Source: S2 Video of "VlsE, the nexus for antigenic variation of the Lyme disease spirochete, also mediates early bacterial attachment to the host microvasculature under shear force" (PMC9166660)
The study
The authors inject GFP-expressing B. burgdorferi into the tail vein of anaesthetised mice and use spinning disk confocal intravital microscopy to watch the bacteria in small vessels near the knee joint under blood flow. They compare strains with and without particular bacterial surface proteins.

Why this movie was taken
It compares three strains side by side. Left, "Non infectious": strain GCB705, used as the negative control. Middle, "Infectious": infectious strain with both proteins, GCB726 according to the figure the caption refers to. Right, "VlsE-, BBK32-": a strain lacking the two surface proteins VlsE and BBK32 (GCB4036). Spirochetes are green (GFP); vessel walls are red (anti-CD31 antibody, Alexa Fluor 647). The caption says BALB/c mice, filmed 5 to 45 min after injection of 3 x 10^8 bacteria. Each panel has its own clock, running from about 2 s to 16 s. Scale marks 50 µm.

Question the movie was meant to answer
How do spirochetes of each strain behave in the vessel, and does this differ between strains?

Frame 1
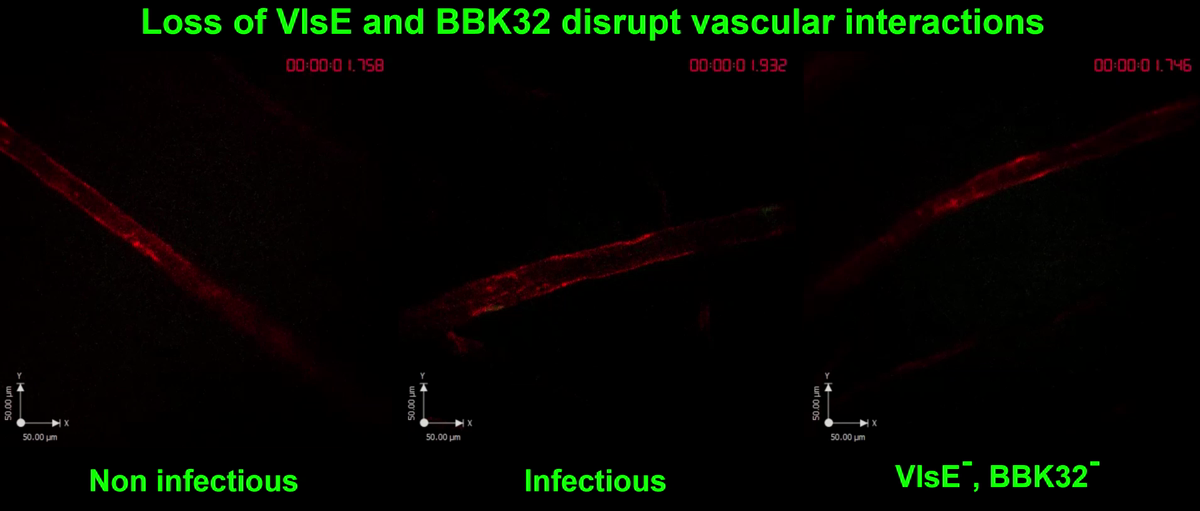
Each panel shows a small vessel near a mouse knee joint: a tube of endothelial cells, outlined by anti-CD31, carrying blood that should contain injected GFP spirochetes. The infectious panel's vessel is about 35 µm across and the other two only about 20-25 µm, so flow need not match. All three are probably venules, the vessel type in which earlier work counted *Borrelia* adhesion (PMC2542414).

To leave the blood, a spirochete must first catch the wall while flow pulls it downstream. In other studies, bacteria tether briefly, drag along the endothelium or stop, and a few later cross the wall. Surface adhesins make the bonds: BBK32 binds fibronectin and glycosaminoglycans. VlsE is best known for antigenic variation, so its part in adhesion is the newer question. The comparison asks whether removing both proteins makes bacteria behave like the non-infectious control, carried past without holding on.

At about 2 s, the endothelium is continuous in all three vessels. In the infectious vessel, faint GFP lies inside one end of the lumen close to the wall, with another trace along the lower wall at the opposite end. These are probably spirochetes, but one frame cannot separate attached from passing cells. No distinct spirochete stands out in the other two vessels; that does not mean their blood is empty, since fast or out-of-focus cells may be too dim to see.

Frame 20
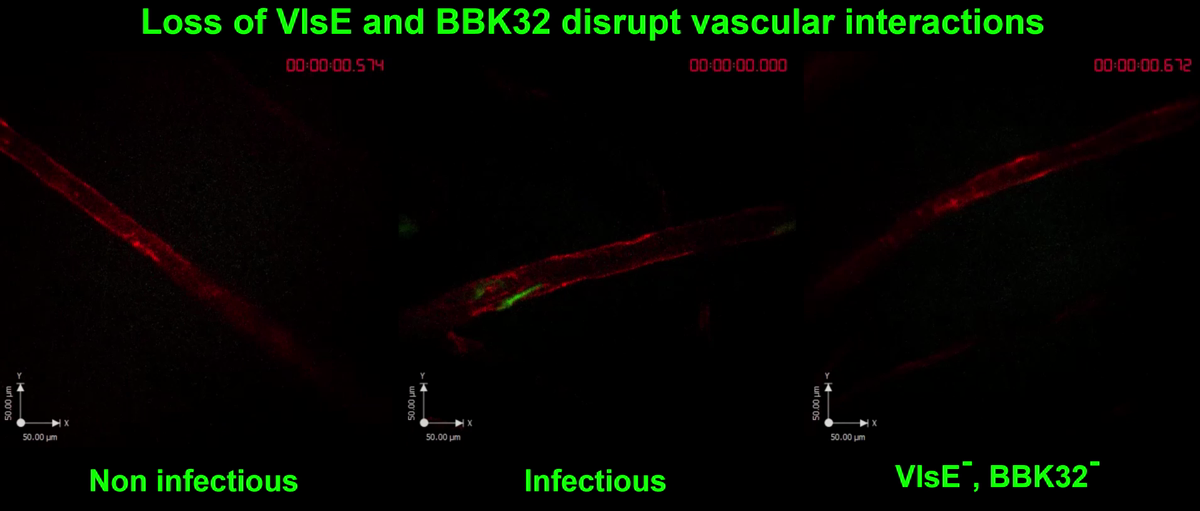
Infectious spirochetes occupy the lumen and wall zone of their vessel, while neither of the other strains shows a distinct cell. The panel clocks have stepped back, to 0.0 s for the infectious strain and about 0.6 s for the others, so the held opening view at about 2 s comes later in recorded time, and the change should not be read as bacteria arriving.

At 0 s, strong GFP lies along the lower endothelium, with a weaker patch toward the opposite wall. The streak is roughly 60 µm long, several times one *Borrelia* cell (typically 10-20 µm), so it is either several spirochetes or one smeared by movement during exposure. If the recording is continuous, most of this signal has gone by 1.9 s, favouring passage or brief contact over firm arrest; a faint trace near the same wall could be a cell that stayed.

Blurred GFP outside the CD31-outlined vessel is probably in another, out-of-focus vessel and does not show escape.

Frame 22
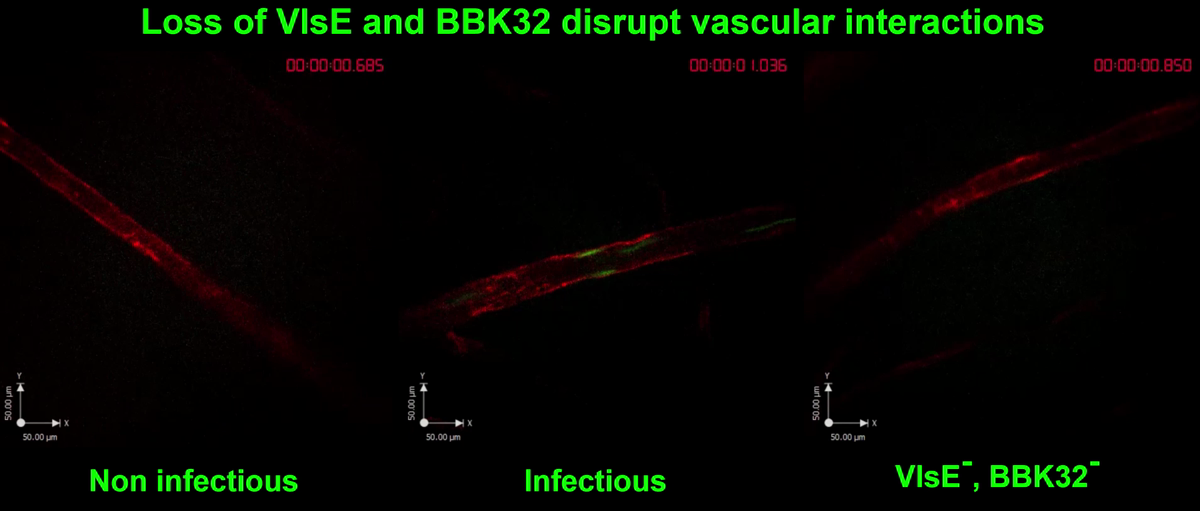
Infectious spirochetes are moving along the vessel, with several running close to the endothelium. The strong streak and its weaker neighbour have left their starting positions. By 1.04 s, GFP lies further along in the same direction, in short streaks against both CD31-marked walls and one in the lumen between them, while other cells appear near either end. If the first pair of signals is the same pair seen later, they moved at very roughly 100-200 µm/s, but cells could have been swapped between exposures. No infectious spirochete has visibly arrested.

Blood flows slowest next to the wall, so position alone could explain modest speed. Brief adhesin bonds would slow cells further, but these frames cannot separate the two.

The GFP outside the vessel has vanished, supporting a cell passing elsewhere rather than escape.

The non-infectious and VlsE-, BBK32- vessels still show no distinct cell, but their clocks advanced only 0.11 and 0.18 s, against 1.04 s here, so this absence is weak evidence.

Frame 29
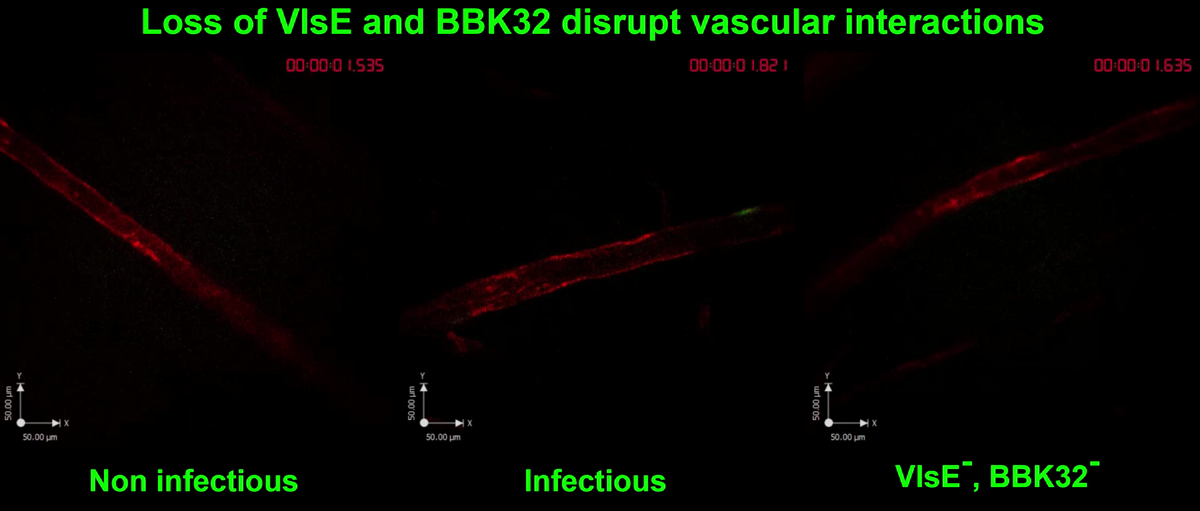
An infectious spirochete travels along the endothelium without arresting: its last three positions beside the upper CD31-marked wall give about 130-170 µm/s. Fainter GFP in the lumen may cover several hundred µm/s if the matches between exposures are right, so my earlier estimate cannot stand for every cell.

At 1.43 s, GFP makes a sharp bend, one arm on the wall and the other across the stream. A bond probably held part of a flexible spirochete while flow swung the rest, and by 1.54 s the bend is gone. Tumbling in shear, or two overlapping cells, could look similar, so this is a candidate tether.

By 1.82 s the stretch of lower wall that carried the trace in the 1.9 s view is empty, and faint GFP lies only at the upstream end of the vessel. That trace is therefore probably this cell arriving, not one that stayed, as I had suggested.

The non-infectious and VlsE-, BBK32- vessels show no distinct cell over another 0.8 s or so. That fits weak wall interaction, but fast free cells may blur below detection.

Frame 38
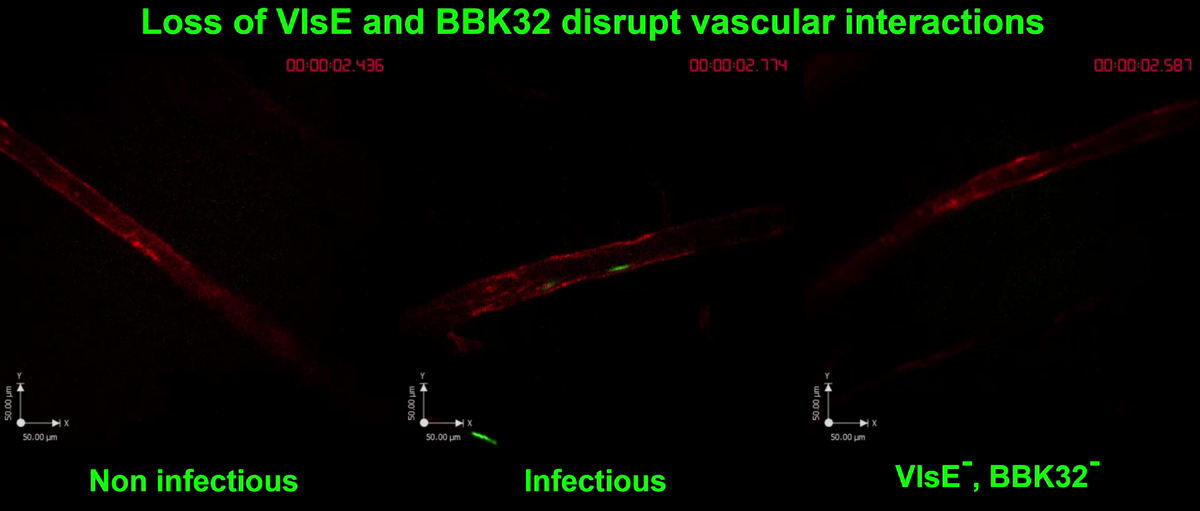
Infectious spirochetes keep travelling along the endothelium, but they slow together before speeding up again. The faint cell beside the lower wall at 1.9 s advances only about 17 µm by 2.2 s, almost stopping between 2.10 and 2.22 s. It then brightens and runs about 150 µm by 2.77 s, near 270 µm/s. Its steps join up, so this is probably one cell throughout, with a fainter cell following it. The cell near the upper wall, far downstream, also drops from about 240 µm/s to near rest between 1.93 and 2.22 s. Two distant cells slowing at once points to a dip in blood flow more than to adhesin bonds, although a brief tether on either cell is possible. None arrests.

Outside this vessel, a thin, wavy spirochete comes into focus and slides the opposite way at about 40-75 µm/s. *Borrelia* swims at only a few µm/s in other studies, so blood probably carries it through a small vessel whose CD31 is not visible here. This again argues against escape into tissue.

The non-infectious and VlsE-, BBK32- vessels show no distinct cell for another 0.9 s or so, still compatible with either weak adhesion or undetected fast cells.

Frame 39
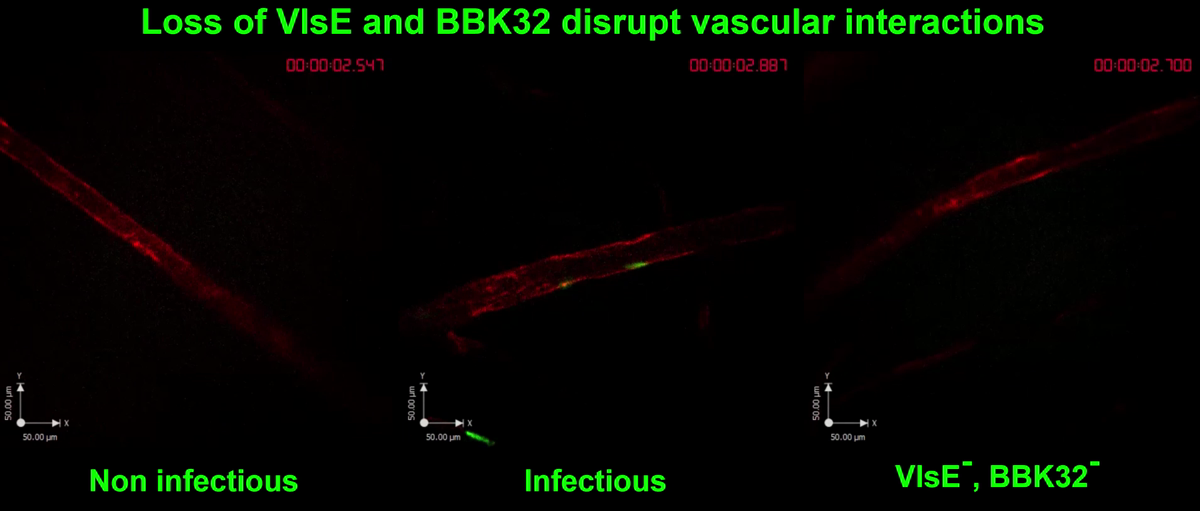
Two infectious spirochetes move downstream together beside the lower endothelium, and neither arrests. In 0.11 s the brighter one advances about 20-25 µm and the fainter one behind it about 20 µm, so both travel at roughly 180-200 µm/s. The leader is therefore slower than the 270 µm/s or so of its approach. Drag from brief adhesin bonds could cause this, but so could drifting into the slower blood next to the wall, and one short step is too little to choose. Their nearly matched speeds fit two cells in the same slow layer of flow. The trailing cell's GFP now overlaps the CD31-marked wall, which suggests closeness but does not prove a bond.

The spirochete outside this vessel still slides the opposite way, at about 50-70 µm/s, consistent with transport through a separate small vessel.

The non-infectious and VlsE-, BBK32- vessels show no distinct cell, but another 0.11 s adds little.

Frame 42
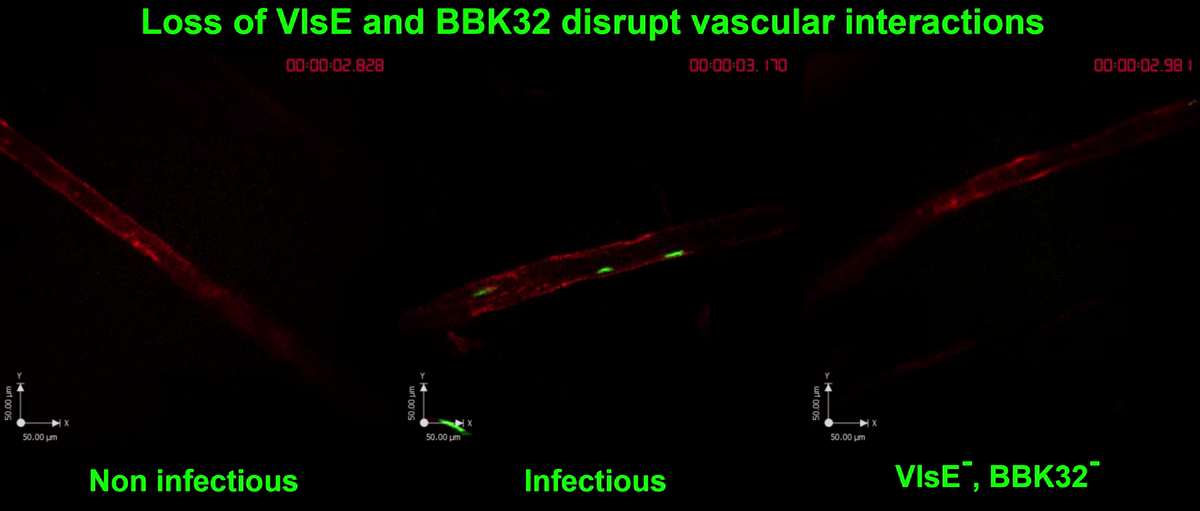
Infectious spirochetes keep flowing downstream near the endothelium, and their speeds look more like layered flow than capture. The two cells along the lower wall each cover about 50 µm in 0.28 s, roughly 170-180 µm/s, and stay about 90 µm apart. The trailing one passes a bright CD31 spot without stopping and then lies slightly inside the lumen, so its earlier overlap with the wall was probably not a lasting bond. A third spirochete enters nearer the middle of the vessel at about 280 µm/s. Slower travel beside the wall is expected of flow alone, though very brief adhesin bonds could still add drag.

The spirochete outside this vessel bends and speeds up to roughly 90, then 130 µm/s. This is far beyond swimming speed, and strengthens the case for transport by blood.

The first double-mutant GFP appears: a faint, short signal beside the wall at one end of the VlsE-, BBK32- vessel, cut off by the edge of view. It is probably a cell arriving, but its speed cannot be judged yet. The non-infectious vessel shows no distinct cell.

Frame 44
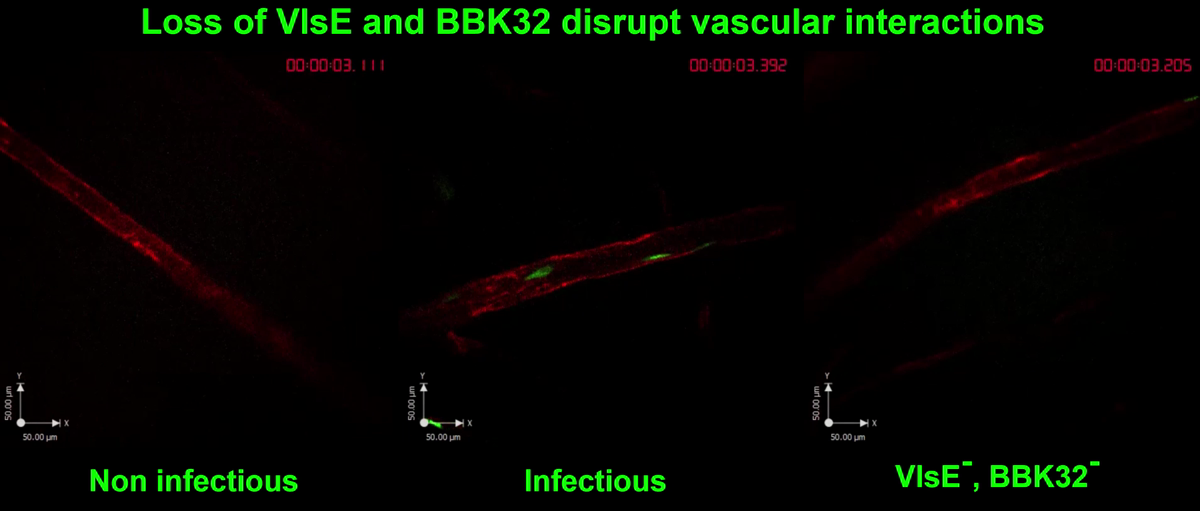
Infectious spirochetes near the lower endothelium slow briefly and then speed up, a better candidate for brief contact than the steady gliding before. The leader drops to about 100 µm/s as it reaches the CD31-marked wall, then recovers to roughly 250 µm/s. The cell behind goes from about 240 to 370 µm/s and closes the gap to about 60 µm. The spirochete nearer midstream holds about 320-340 µm/s, so a pulse in blood flow alone does not easily explain the change. Short adhesin bonds could cause it, as could tumbling or drifting into slower blood near the wall. None arrests.

The spirochete outside this vessel still moves the opposite way and is now partly hidden by the scale mark, so its shorter outline says little.

In the VlsE-, BBK32- vessel, the faint GFP at one end shifts only a few µm over 0.22 s. It may be one slow mutant cell, or successive cells cut off by the field edge. The non-infectious vessel shows no distinct cell.

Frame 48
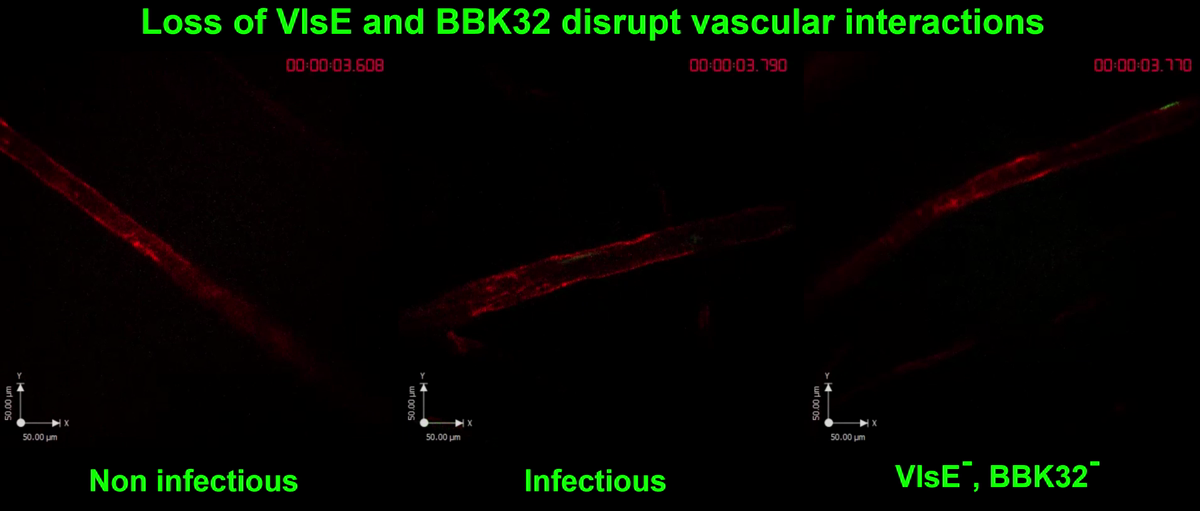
The infectious spirochetes are speeding up with the blood, and none arrests. The one in midstream goes from about 320-340 µm/s to roughly 410 and then 580 µm/s by 3.79 s. Another, running close to the upper CD31-marked endothelium, goes from about 270 to 440 and 630 µm/s, if it is one cell throughout. Because both accelerate together, blood flow probably rose, which weakens my bond-release reading of the recent wall-cell speed-up. Both lower-wall cells are gone from their last positions, so any bonds were brief. Outside the vessel, the thin spirochete and a second blurred one are no longer visible.

In the VlsE-, BBK32- vessel, the GFP at one end now moves fully into view as one elongated cell near the wall, at about 50 µm/s over 0.57 s. This favours one slow mutant over successive cells. Slow flow there could explain it, as could drag through other adhesins, so its speed cannot be compared directly with the infectious cells. The non-infectious vessel again shows no distinct cell.

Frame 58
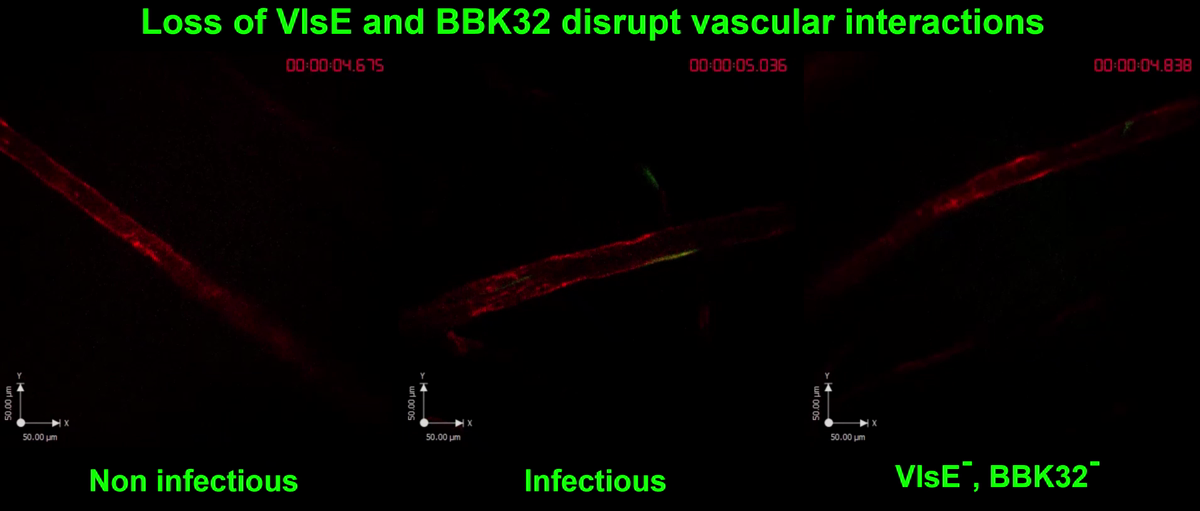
The double mutant is slowed by something near its vessel wall, although it lacks both VlsE and BBK32. If it is one cell throughout, it covers about 25-30 µm in the first 0.28 s, almost stops for 0.22 s, bends across the lumen while drifting slowly, then covers about 20 µm in 0.17 s. This uneven travel, still averaging roughly 50 µm/s, is less like steady gliding in slow blood than the previous interval suggested. It could be a brief tether through another adhesin; tumbling in shear, pulsing flow or a swap of cells remain possible.

Infectious spirochetes pass in bursts, and none visibly arrests. A bright 75 µm streak fills midlumen at 4.07 s and is gone by 4.35 s; it is probably several aligned or motion-smeared cells. At 5.04 s new GFP, about 60 µm long, overlaps the lower CD31-marked wall. It was absent at 4.75 s, so it is recent, and contact is unproven. An elongated spirochete also appears outside the vessel, beside a faint CD31-marked branch that runs to the upper wall, so that branch probably carries it.

The non-infectious vessel shows no distinct cell for another 1.1 s.

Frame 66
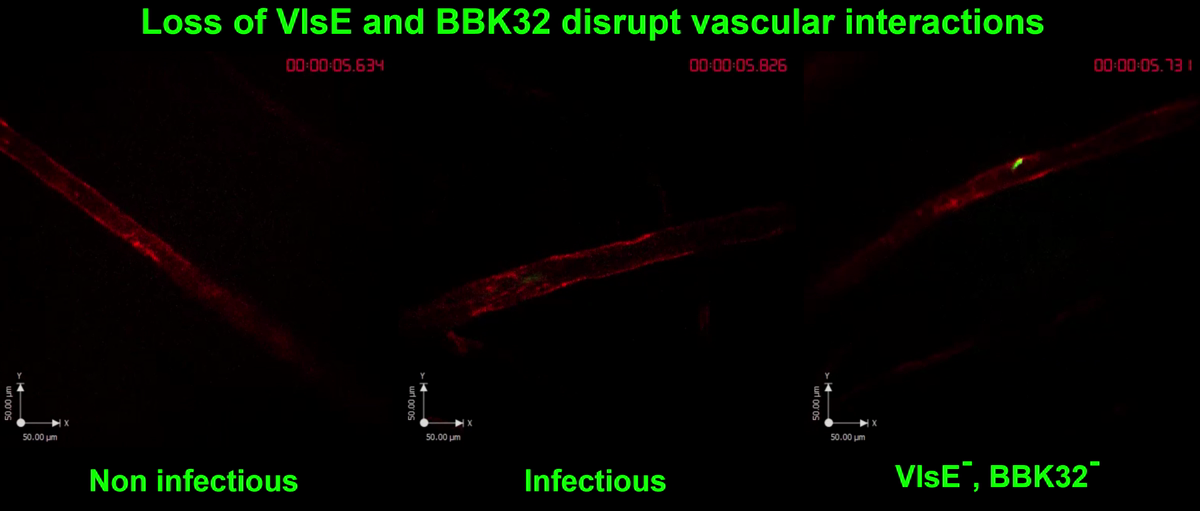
The double mutant has lost whatever slowed it and now runs steadily along its vessel. It covers about 150 µm in 0.89 s at roughly 140-210 µm/s, without a pause, against about 50 µm/s before. It passes along the CD31-marked upper endothelium, overlaps it at about 5.5 s, then angles slightly into the lumen. Its GFP brightens on the way, most likely because the cell moves into focus. My earlier tether reading is still possible as a transient bond, but faster blood or a shift to a quicker layer could equally explain the release. This speed resembles that of the early infectious wall cells, so one mutant gives no clear strain difference.

Infectious spirochetes do not hold either: the GFP on the lower wall at 5.04 s is gone from there by 5.26 s. New signal near the vessel's other end is followed by midlumen GFP 0.18 s later, which implies very fast transport if it is the same group. By 5.71 s little remains.

The non-infectious vessel still shows no distinct cell.

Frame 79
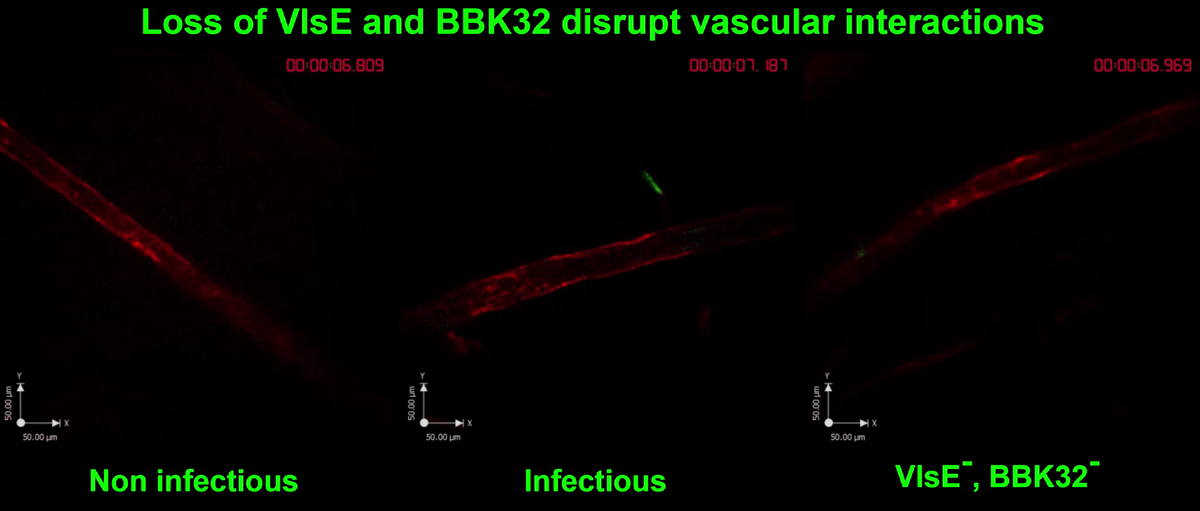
The infectious vessel receives spirochetes from a small tributary: faint CD31 marks the branch meeting its upper wall, and elongated GFP follows it. Faint GFP in its outer part at 6.11 s and a streak at the junction at 6.33 s imply about 350-400 µm/s toward the main vessel, if they are one cell. A brighter streak lies in the outer branch by 7.19 s, aligned with it; at about 35 µm long, it is probably smeared by movement or more than one cell. Cells moving into the main vessel confirm that the spirochete beside this branch at 5.04 s was in blood, and an inflowing branch fits a venule. Midlumen GFP covers about 150 µm in 0.29 s, over 500 µm/s, without arresting.

The double mutant runs along the upper endothelium, rising from about 100 to 170 µm/s, then averages roughly 210 µm/s if the dim cell at 6.97 s is the same one. Its slower start could be brief wall drag or slow near-wall flow; no lasting bond forms.

The non-infectious vessel still shows no distinct cell.

